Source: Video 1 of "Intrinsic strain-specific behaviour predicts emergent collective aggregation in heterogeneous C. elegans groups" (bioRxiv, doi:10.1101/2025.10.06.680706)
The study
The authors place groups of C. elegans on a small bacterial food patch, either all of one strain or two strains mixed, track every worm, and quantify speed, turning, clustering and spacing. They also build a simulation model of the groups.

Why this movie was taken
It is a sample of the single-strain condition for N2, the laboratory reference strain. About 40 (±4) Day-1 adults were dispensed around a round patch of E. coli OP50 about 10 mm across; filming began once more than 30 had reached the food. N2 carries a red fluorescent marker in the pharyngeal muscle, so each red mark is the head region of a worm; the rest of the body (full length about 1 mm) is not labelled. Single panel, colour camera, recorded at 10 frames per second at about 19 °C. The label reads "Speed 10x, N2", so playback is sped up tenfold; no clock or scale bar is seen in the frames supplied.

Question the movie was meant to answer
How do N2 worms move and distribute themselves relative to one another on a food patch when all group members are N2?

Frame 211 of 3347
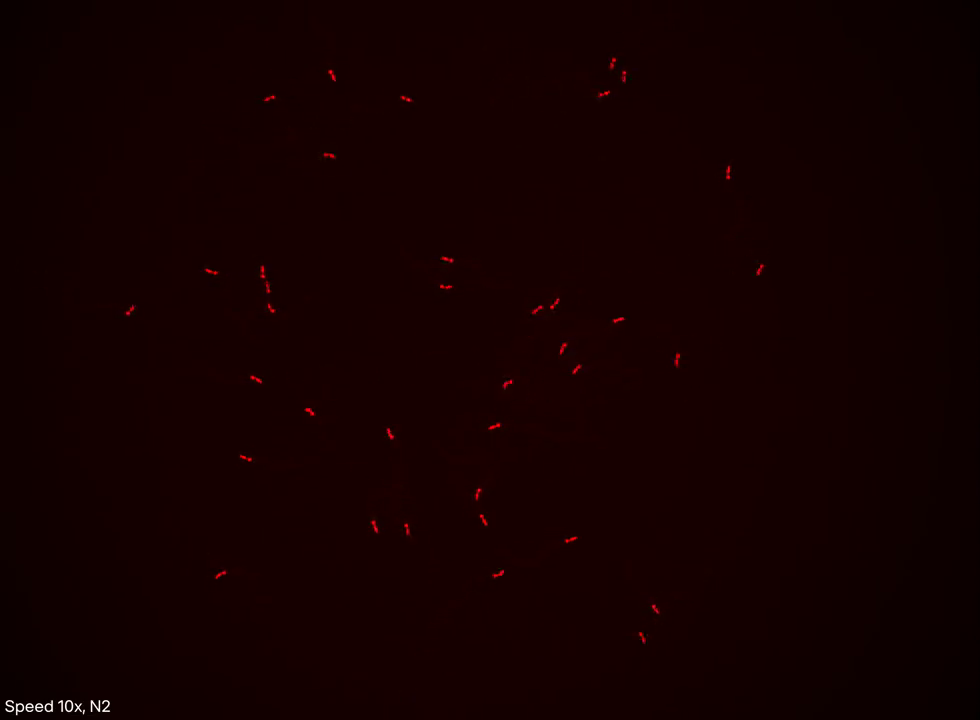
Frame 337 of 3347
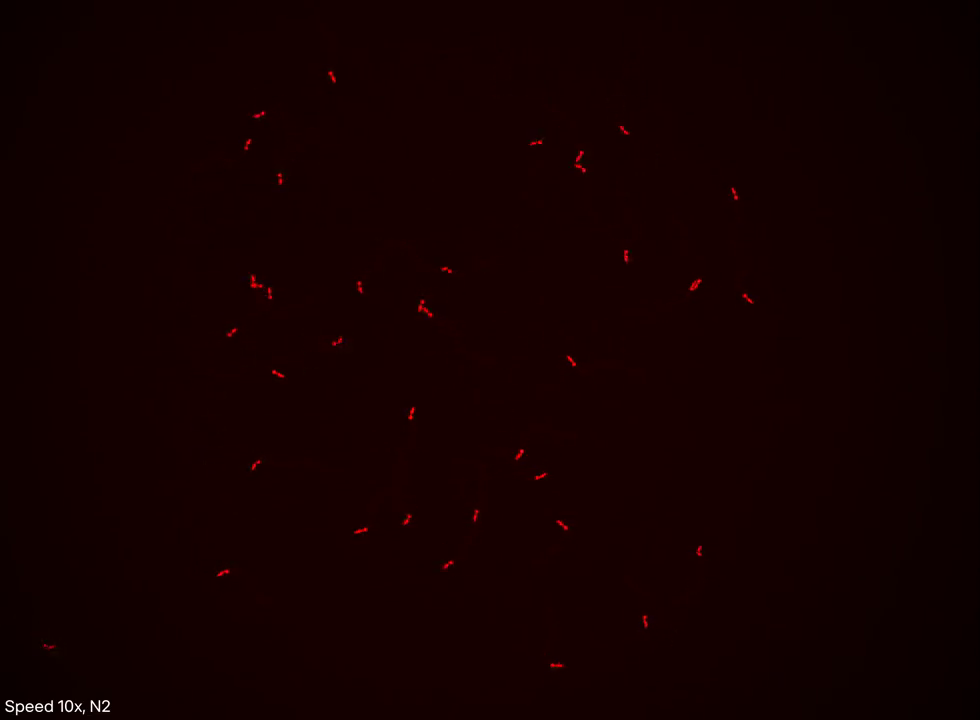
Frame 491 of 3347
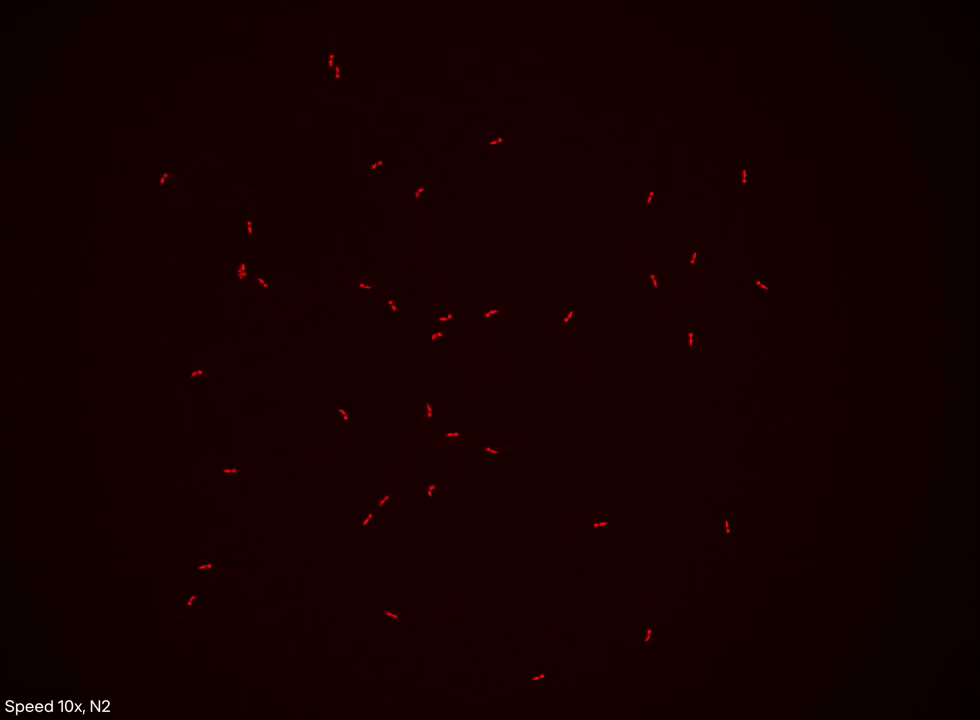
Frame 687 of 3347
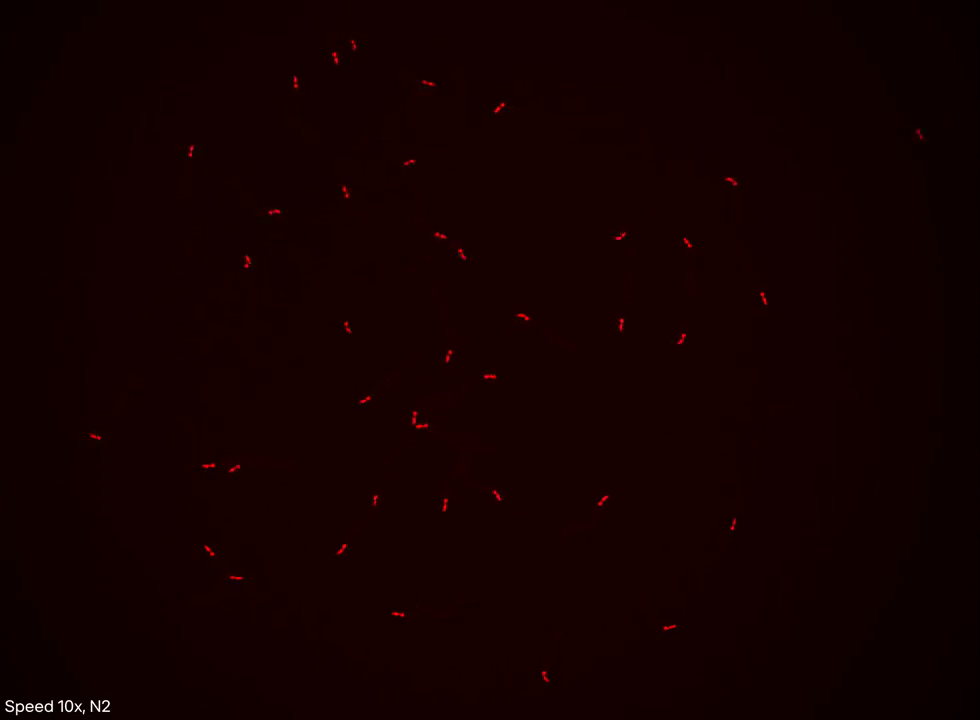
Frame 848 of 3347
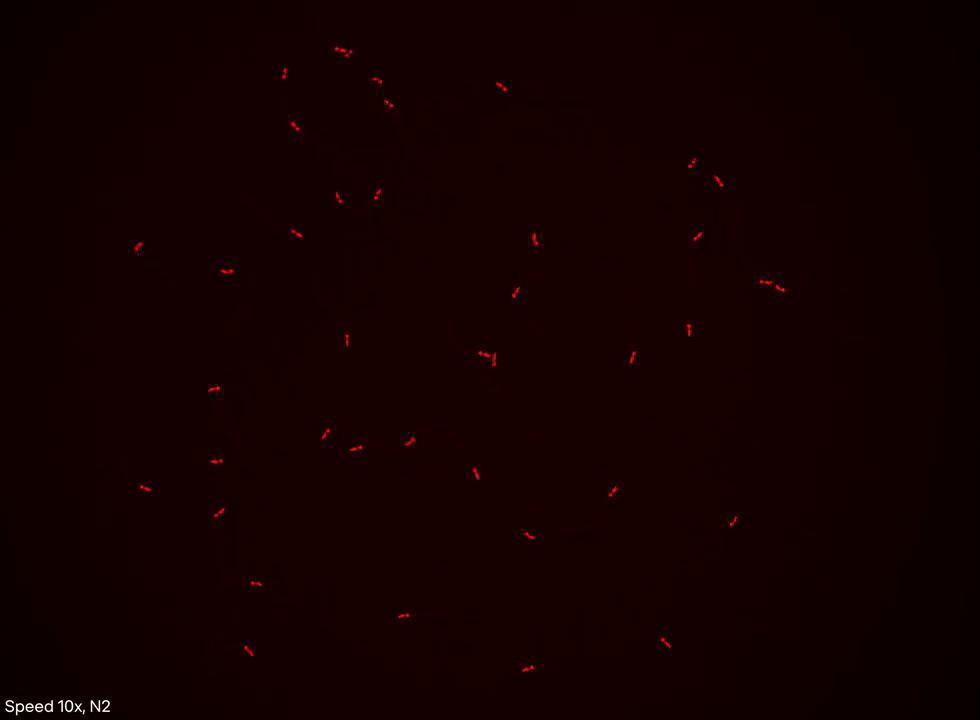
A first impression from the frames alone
One spot on the upper margin holds at least one head through most of the movie while its occupants change. In nearly all contact-sheet panels from frame 96 onward, at least one head lies at or very near the same small upper-margin site. The site shifts slightly inward along the margin around 1243-1401. Exceptions are few, for example 2087-2104, 2773 and 3060-3123, when the nearest head is a little farther off. With about 40 heads spread over the whole circle, a spot this small should usually be empty. The notes describe a pair, a trio and files here as separate gatherings, but together they look like a lasting feature of the place. Inference: it could be one worm resident for very long periods, a relay of worms held by locally rich food or an edge irregularity, or a cue left by earlier occupants. The site was picked after seeing the movie, so an unbiased map is needed.

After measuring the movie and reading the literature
Busiest spot on the lawn: mostly lingering worms
One small place near the edge of the food patch had a worm head in or near it for most of the first two thirds of one movie, mainly because two or three worms sat there for a long time with overlapping stays, which is about as often as lingering worms would be expected to share a place by chance.

N2 worms on food switch between roaming and dwelling, and a dweller can keep its head almost still for minutes. The question was whether a small place on the upper-left margin is special, or merely where dwellers sat. Two decisive tests cannot be run: there is no image of the bacteria, and the other six N2 replicates are not supplied.

The place is real on this one plate. A map of every head in 558 frames, with no site chosen beforehand, peaks there at 3 of 3 radii; some head lies within 30 px (about 0.45 mm) in 82% of frames, against an arena median of 22%. But a busiest place must exist. When each track is turned by a random angle, keeping its pauses and distance from the centre, the busiest place is still occupied 67% of the time. The observed value exceeds this at 2 of 3 radii (p 0.11, 0.015, 0.007; the smallest about 0.02 after correction for three radii). Mean head count does not significantly exceed it.

Changing occupants are only partly right. The tracker reported a handover near frame 427, but frame by frame a still worm is touched by a visitor and apparently stays. On that reading one worm stays from about frame 61 to 1300-1400 and a second from about 619 to 2180, while a third shares the place around 985-1273, where overlaps leave names uncertain. Later, worms pass more briefly.

Are such shared stays unusual? Across the lawn there were 70 long stays by 44 tracks. Pairs by different tracks within 30 px numbered 21, against 19.2 expected from rotation (p 0.36), and 16 against 14.4 with this site removed. So long stayers do not share places more than chance predicts, and the N2 clustering the authors plot (Figs 1e, 3b) is not needed to explain them.

Nor does the place clearly hold newcomers. After the early residents' tracks are removed, visits at 30 px are ordinary in occupancy, length and number (67th-89th percentile of edge positions); at 45 px occupancy reaches the 93rd-96th. The N2 worms of the mixed movie show no such place (0 of 1; p 0.25-0.61), with less power.

The best reading is ordinary dwelling with chance overlap of two or three long stays. Seen: the stays and their overlap. Untested: why these worms stopped there. A local food difference or residual cue is not excluded, since the maximum beats the rotation null at two radii. The parts of the paper read do not map sites. Long dwelling and edge preference on small lawns are already published (PMC10752585).

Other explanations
1. A real local property (thicker food, edge irregularity): about 0.17. For: site slower than the rest of the edge (but mostly the same residents); 2 of 3 radii; newcomer occupancy at the 93rd-96th percentile at 45 px. Against: newcomers at 30 px are ordinary in occupancy, visit length and number (67th-89th percentile); the late edge maximum is near (410,48-62); fresh seeding was used to avoid an edge ring. A bright patch in the median image lies where the resident's body lies; it dims 20.8 to 18.1 while a control box dims 20.0 to 18.5, so a plate mark is neither shown nor fully excluded.
2. Attraction to the resident or a cue left behind: about 0.1. For: the second and third worms joined an occupied place. Against: overlapping long stays are not significantly in excess across the lawn (10 pairs against 6.5 within 30 px, p 0.125; 6 against 4.7, p 0.34, with site stays removed); newcomers do not stay notably long.
3. Artefact (camera, drift, stuck pixels): about 0.02. Heads move, turn and overlap there; the pixel is empty in other movies.
4. One worm for the whole movie: about 0.01. At least two heads are present together for long periods.

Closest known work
Nearest, opened by keyword: PMC10752585. Wild-type worms on small lawns roam a median 12% of the time, and prefer the denser lawn edge. Same: long stays, also near the edge. Differs: single animals; in the passages read, no test of one place shared by several worms.
PMC2762077 (opened by keyword): dwelling and roaming on food, dependent on food concentration. Differs: no shared site in the passages read.
Not opened, abstracts only: PMC6522220 (aggregation and swarming), PMC8260229 (pheromone in depleted patches), PMC3937155 (npr-1 and lawn edges).
Left as new: only a borderline busy place on one plate.

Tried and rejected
Relay of many worms as main cause: rejected; two or three residents supply most of it and the first exchange was most likely a tracker swap. Clustering of long stays as cause of the excess: tested, not supported. Fixed camera feature: rejected. A null run stopped before the 30 px radius and was rerun. The simulation maximum of 1.0 is the legend dot and was discarded. Real time per frame could not be read; about 2 s per kept frame is inferred assuming 30 fps playback.

